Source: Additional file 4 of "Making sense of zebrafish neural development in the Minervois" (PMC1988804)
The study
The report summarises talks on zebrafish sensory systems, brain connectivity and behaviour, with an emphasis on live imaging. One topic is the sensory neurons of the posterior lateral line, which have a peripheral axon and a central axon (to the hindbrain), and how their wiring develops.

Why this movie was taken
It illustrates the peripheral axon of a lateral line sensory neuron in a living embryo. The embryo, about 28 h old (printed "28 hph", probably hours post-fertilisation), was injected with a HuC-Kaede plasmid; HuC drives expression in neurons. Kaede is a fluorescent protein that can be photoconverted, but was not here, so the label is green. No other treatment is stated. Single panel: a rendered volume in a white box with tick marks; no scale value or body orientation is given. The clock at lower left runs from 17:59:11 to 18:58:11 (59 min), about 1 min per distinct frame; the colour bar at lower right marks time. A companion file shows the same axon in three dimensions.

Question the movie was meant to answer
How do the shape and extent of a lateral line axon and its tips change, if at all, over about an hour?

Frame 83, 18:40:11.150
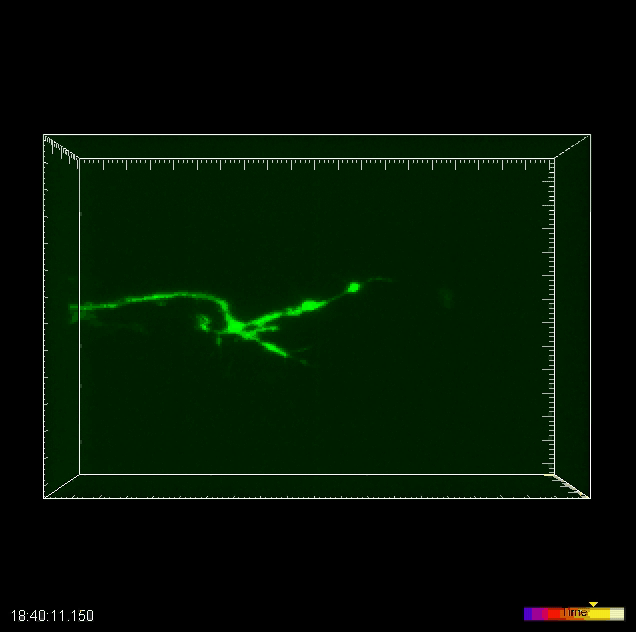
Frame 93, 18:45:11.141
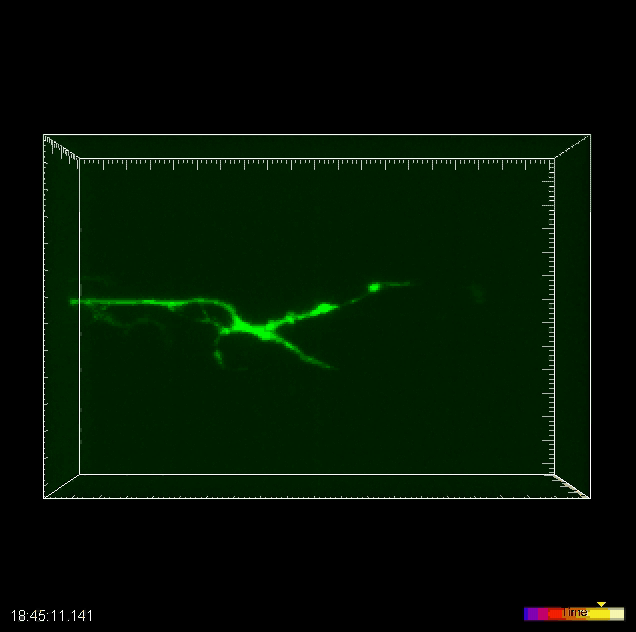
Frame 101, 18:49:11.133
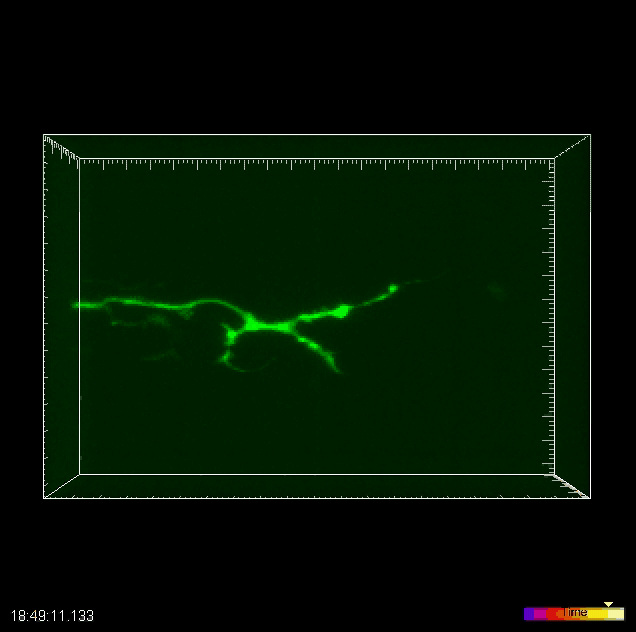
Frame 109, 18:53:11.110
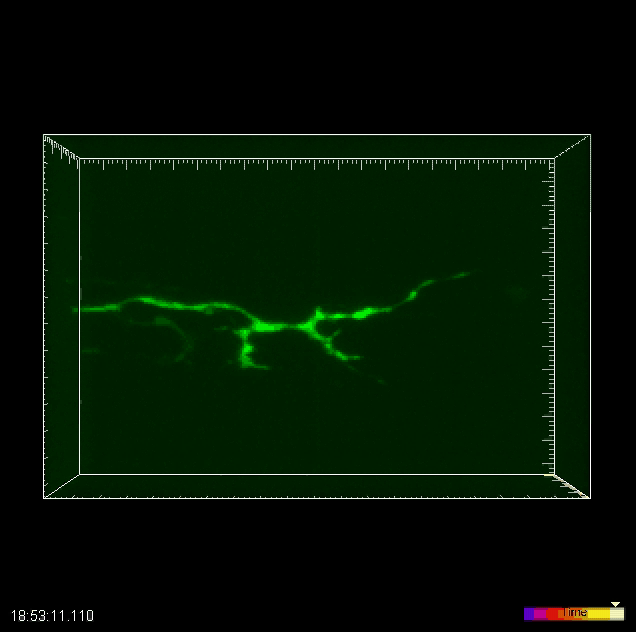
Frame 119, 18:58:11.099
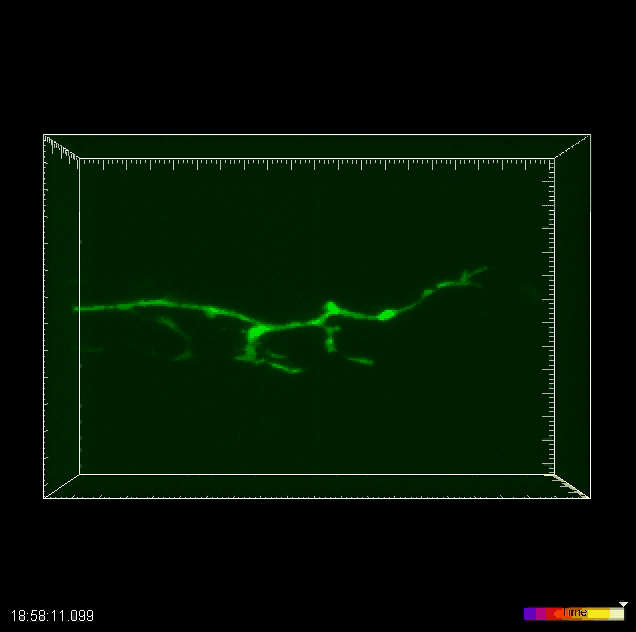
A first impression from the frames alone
New axon length appears almost entirely in one short interval just beyond the bend, while the terminal part moves forward as a unit. Seen: at 18:45 the forward prong and the backward branch leave almost the same thick junction. By 18:58 a long, thin piece of shaft separates them. By eye on the contact sheets this interval grows several-fold. Over the same time the spacings from divergence point to distal swelling, and from swelling to knob, change little. One branch point has in effect become two. Inference: lengthening here is not spread evenly along a towed axon, nor added only at the tip. It looks like stretching or insertion of shaft next to an anchored point. The notes describe stretching of the junction, but not how closely the gain is confined to it. Zippering of the prong against the shaft could also move the divergence point early on, when the junction is thick, but the later single-neurite calibre fits stretch or insertion better.

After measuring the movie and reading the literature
An axon lengthens past a slow-moving branch point
In one fish sensory axon, the stretch just past a slow-moving side branch more than doubled in length in 13 minutes and thinned, but the stretch just before that branch shortened, so over half of the apparent new length was offset upstream.

The first reader saw a piece of shaft appear between two branch roots of a lateral line axon and proposed that new length is inserted or stretched there. In this one axon the sighting is right; the inference is only partly right. The deciding test, a material mark on the shaft, cannot be run on this movie.

Between 18:45 and 18:58 the interval from the bend with the backward branch (B) to the departure of the forward prong (D) grew from 30 to 71 pixels. D to the swelling (S) went from 64 to 70, and S to the knob fell from 56 to 47 (repeatable to 2-4 pixels). The three distal landmarks advance at 4.1-4.8 pixels per minute, so the end moves roughly as a unit. 

Depth was a serious worry, because the companion file shows the axon arching toward the viewer. I recovered that movie's camera from the printed box (error below half a pixel) and triangulated. B-D still grows, from 30 to 47 by 18:52 and to a poorly constrained 67 by 18:55, while D to the knob stays at 113-123.

Going upstream changes the reading. From a proximal twig (P) to B, length falls from 78 to 54; from a second root further back, 157 to 137. The P-B loss persists with depth. P to S, which spans the bend, is 171 at 18:45, 172 at 18:54 and 195 at 18:58; with depth it gains 8 by 18:55. So most of the early gain beyond the bend is not net lengthening of that stretch; net gain comes late. Because branch roots may slip, I also matched brightness texture along the upstream shaft: it moves caudally at about 2.6 pixels per minute, faster than B at 1.5, with some poor matches.

Two other processes contribute. Early on, D approaches S, as if the prong root slides or zippers. And B-D thins from about 12 to 5 pixels with little change in total green, as if a thick junction is drawn out. That favours local stretch. Green lost from P-B does not turn up in B-D or D-S, which counts against shaft simply passing through B; it may have fed the backward branch.

I favour a lagging branch on a moving axon, combined with thinning of the junction (about 0.5), over stretch or insertion alone (0.3). That the branch adheres, and that the primordium pulls, are untested.

The paper says only that this is a growing axon; the figures viewed do not show it. Bulk forward movement of axons in vivo is known, with branch points cited as moving too; moving zipper vertices and tension-shifted branch points are known. What remains is one new example: opposite length changes either side of a lagging branch.

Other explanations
(1) True insertion or localised stretch in B-D as the main account: 0.3. For: B-D x2.4 in 2D and growing in 3D; thinning at nearly constant green, as a drawn-out junction would give; late net gain in P-S. Against: P-S about flat to 18:54, and P-B and Q-B shorten.
(2) The prong zippers along the shaft so D slides: 0.12 as the main account, but probably contributes at 18:45-18:52. For: 3D D-S falls 76 to 63 while B-D rises 30 to 47 and B-S only 101 to 109; at frames 77-85 the prong joins the shaft by two or three strands that merge. Against: after 18:52 B-D grows without D-S shrinking, and calibre falls.
(3) Depth artefact: under 0.03.
(4) Duplicates, saturation, bleaching: under 0.03 for the length change. Dimming of P-B and D-S limits only the label accounting.

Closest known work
Nearest: PMC3823856 (keyword passages opened). Docked mitochondria advance along the axon and in the growth cone of fly motor axons in vivo; it cites work in which branch points also translocate forward, as in a stretching material, with forces lost to adhesions along the axon. Same: bulk forward movement, not tip-only growth. Differs: fly, organelle markers. What is left as new: in one lateral line axon, opposite length changes on the two sides of a lagging branch root.
PMC5478281 (keyword passages opened): axon shafts zipper, vertices move at about 1 µm/min ex vivo; it cites Condron and Zinn 1997, where unbalanced tension quickly shifts a branch point. Differs: culture, separate axons.
PMC6718271 (keyword passages opened): pLL pioneer growth cones associate extensively with the guiding primordium. Same neurons; no analysis of where length is gained in the passages read.
PMC5544698 (search abstract only): bulk microtubule and organelle advance in culture.

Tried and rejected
Depth foreshortening as the cause: rejected by two-view triangulation. Pure zippering for the whole window: rejected, since B-D plus D-S contour grows about 94 to 141 px. Net insertion throughout: not supported, since P-S is about flat to 18:54 although the same measure detects the later 23 px gain. P misidentified as the sole cause of upstream shortening: made unlikely by Q and by shaft texture. Tracing lost P-B material by label: came out against simple pass-through, but soluble Kaede can redistribute. Triangulation at 18:55 is weak (tilt about 10 degrees) and impossible at 18:58.

